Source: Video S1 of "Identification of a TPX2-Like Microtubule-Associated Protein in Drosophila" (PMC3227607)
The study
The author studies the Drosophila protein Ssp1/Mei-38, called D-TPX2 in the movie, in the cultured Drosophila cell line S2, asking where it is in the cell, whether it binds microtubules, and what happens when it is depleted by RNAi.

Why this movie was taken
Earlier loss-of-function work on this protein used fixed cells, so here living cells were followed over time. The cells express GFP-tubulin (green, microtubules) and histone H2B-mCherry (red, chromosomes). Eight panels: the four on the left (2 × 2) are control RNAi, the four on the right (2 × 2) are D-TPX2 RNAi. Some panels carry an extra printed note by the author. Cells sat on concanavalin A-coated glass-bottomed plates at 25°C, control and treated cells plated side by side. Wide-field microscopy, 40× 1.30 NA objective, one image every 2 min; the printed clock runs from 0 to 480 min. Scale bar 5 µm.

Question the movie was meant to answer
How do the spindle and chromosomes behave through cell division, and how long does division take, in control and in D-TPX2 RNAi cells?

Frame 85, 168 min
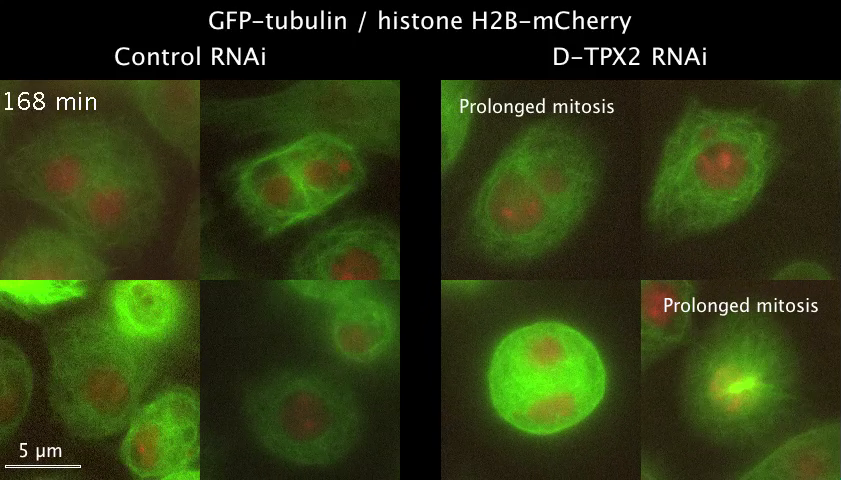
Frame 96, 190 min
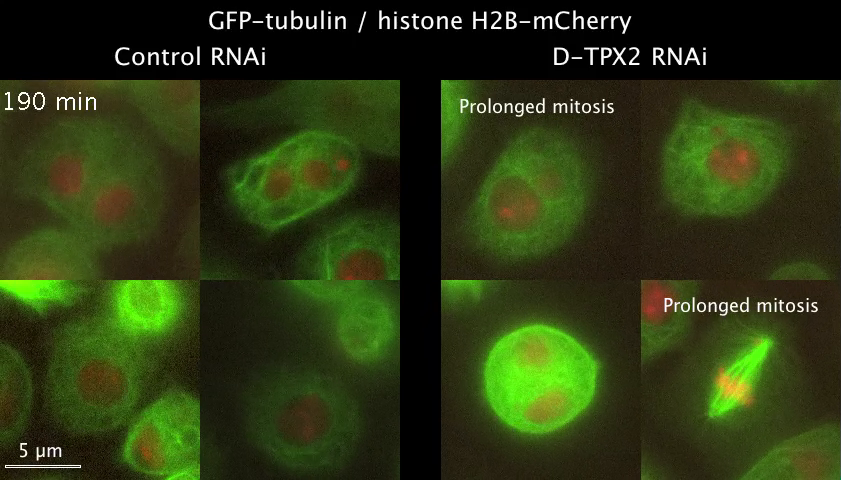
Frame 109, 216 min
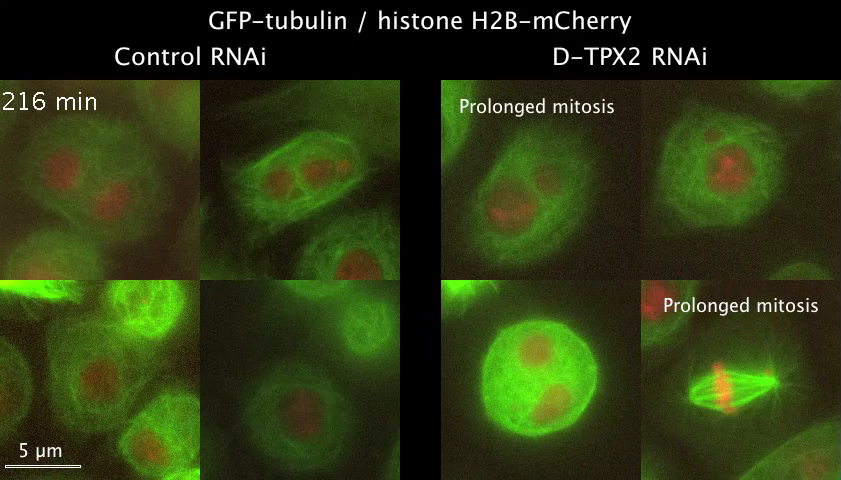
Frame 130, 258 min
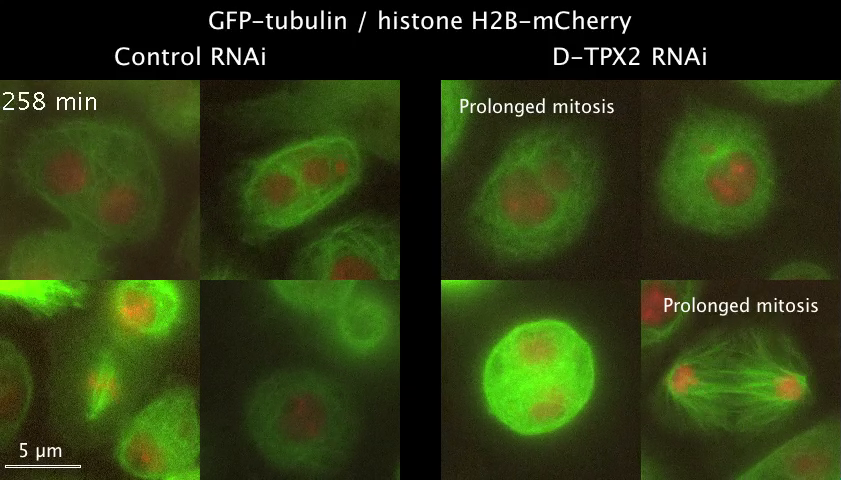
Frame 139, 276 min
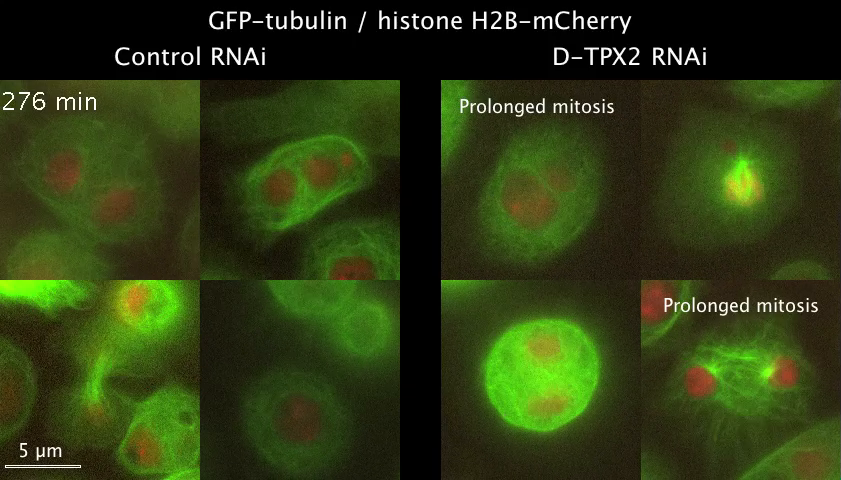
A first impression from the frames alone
The delay has two parts: bipolar spindle formation and later chromosome alignment are both slow in the same cells. From tubulin entry into the nucleus to two resolvable poles, the labelled cells take about 20 min (166 to 186 min) and 22 min (382 to 404 min), passing through a radial microtubule ball with chromatin around it (frames 90, 199). The controls and the other two depleted cells take about 4-12 min by the notes. After bipolarity the labelled cells need about 68 and 46 min more to reach anaphase, against very roughly 10-28 min in controls. The background frames the delay as one total duration. Slow pole separation followed by slow alignment may mean that D-TPX2 helps build the outward-pushing or chromatin-derived microtubules as well as kinetochore fibres. Spindles tilting from end-on could mimic late bipolarisation, and the sample is eight selected cells.

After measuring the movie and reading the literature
Slow cells were also late making two poles
In both of the depleted cells that the author marked as slow, the spindle took about 16-22 minutes instead of 6-12 to become two-ended, but most of their extra time came later, while one or a few chromosomes lingered near a pole.

When the nucleus of a fly S2 cell opens, microtubules flood in, build a two-ended spindle and line up the chromosomes. The first reader proposed that both steps are slow in the two D-TPX2-depleted cells marked 'Prolonged mitosis'. The tests that would show cause (three-dimensional imaging, a centrosome marker, rescue, unselected cells) cannot be done here.

The timing holds in 2 of 2 labelled cells and 0 of 6 others. Their spindles reached 75-90% of metaphase length 16-18 and 20-22 min after nuclear opening, against about 6-12. Anaphase came at 86 and 66 min, against 18-40. Aspect ratio at 1.75 agrees; a stricter cut fails on one wide, saturated, unlabelled cell. The early step is only about 15-40% of the excess. By treatment the count is 2 of 4 against 0 of 4, and the two were selected for slowness.

Most extra time is spent with a plate formed and red signal near a pole, lasting to about 58 and 70 min. This is not special to the labelled cells: after green bleed was subtracted it also shows in one control and one fast depleted cell. In all four, anaphase follows within 4-16 min of its loss, as the spindle checkpoint would predict (established knowledge).

Before opening, the two labelled cells differ. One has a single aster, then a central focus with radial fibres and clumped chromatin; tubulin rises as it opens, so plain tilting is less likely. The other has three separated asters that vanish into a blurred ball; tilt and collapse both fit.

I favour, at about 40%, one chain: poles together after opening, chromosomes gathered round them, some stranded. Human cells follow this logic (PMC9101661). Two results count against it. Control C-BL also showed one focus yet was two-ended in 6 min, and two of the four cells with stranded chromosomes had become two-ended quickly. A separate outward-pushing role for D-TPX2 is not shown.

The source paper reports total duration and a congression delay, and cites monopolar spindles from fixed cells, without splitting the time; Figure 2 shows localisation. The nearest paper, PMC9323100, found more monopolar spindles and slow kinetochore-driven regrowth in fixed Mei-38-depleted S2 cells. What remains new is a live timing in two selected cells: a modest refinement of a known defect. Video S2 has no depletion, so repetition is untestable.

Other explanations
1. D-TPX2 loss weakens chromatin/kinetochore microtubules and so slows both steps separately (the reader's reading; about 25%). For: D-TPX2-GFP is on early bundles; Mei-38 depletion slows kinetochore-driven regrowth and raises monopolar figures. Against: 2 of 4 RNAi cells are not slow. Total spindle tubulin in the ball is not low (R-TL 197-216, R-BR 236-258 from +4 min; R-TR 184-241, C-TR 181-216), though this is display-scaled and differs by cell. Needed test, not possible here: rescue and unselected cells.

2. Tilt: an end-on bipolar spindle taken for a ball (about 20% overall; more likely in R-TL than R-BR). For: R-TL is blurred, with constant tubulin (194-216) from +2 to +20 min; control C-BR is visibly tilted, with the longest control value, 12 min. Against in R-BR: tubulin rises 246 to 311 between +10 and +16 min, with in-focus radial fibres. Wide-field collection and out-of-window light mean this does not exclude tilt. Needed test: z-stacks, absent.

3. Chance and selection (about 15%): if the first phase were independent of the choice, the chosen two would rank top of eight 1 time in 28. Total duration includes the first phase, so this is partly circular. One or two polar chromosomes also occur in control C-TL.

4. Odd starting state: three asters and a red body outside the spindle in R-TL. Against as a general cause: C-TL had four or more foci and took 8-10 min.

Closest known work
Nearest: PMC9323100 (opened by keyword passages). Fixed S2 cells, mei-38 RNAi: shorter spindles, more monopolar spindles, and delayed kinetochore-driven regrowth after colcemid. Same protein, cell line and a matching defect. What is left as new: live NEBD-to-bipolar timing within single delayed cells, in two cells.

PMC3227607 (source, opened in full): total delay and misalignment; cites monopolar spindles; no stage split.

PMC9101661 (review, opened by keyword passages): late centrosome separation gives a rosette, polar chromosomes and slower alignment in human cells; no D-TPX2.

PMC12669969 (opened by keyword passages): Mei-38 acts near oocyte chromosomes; no mitotic timing.

PMC2837481, recalled as the original S2 screen: not in the open collection, unchecked.

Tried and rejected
Repeated frames: none. Automatic chromatin spread was misled by green bleed and a nearby red body; replaced by bleed-subtracted kymographs. These have axis flips in R-BR after about +38 min, so its end time leans on the frames. Polar chromosomes as specific to the labelled cells: rejected, since C-TL and R-TR have them. Aspect >=2 fails for R-BL and would make an unlabelled cell the slowest. Tubulin total as a tilt test: against simple rotation in R-BR, uninformative in R-TL. Nucleus/ring ratio as an NEBD marker: fails under an aster. Multiple asters as cause: C-TL is not slow to bipolarise. Single focus before NEBD as sufficient cause: C-BL is fast.

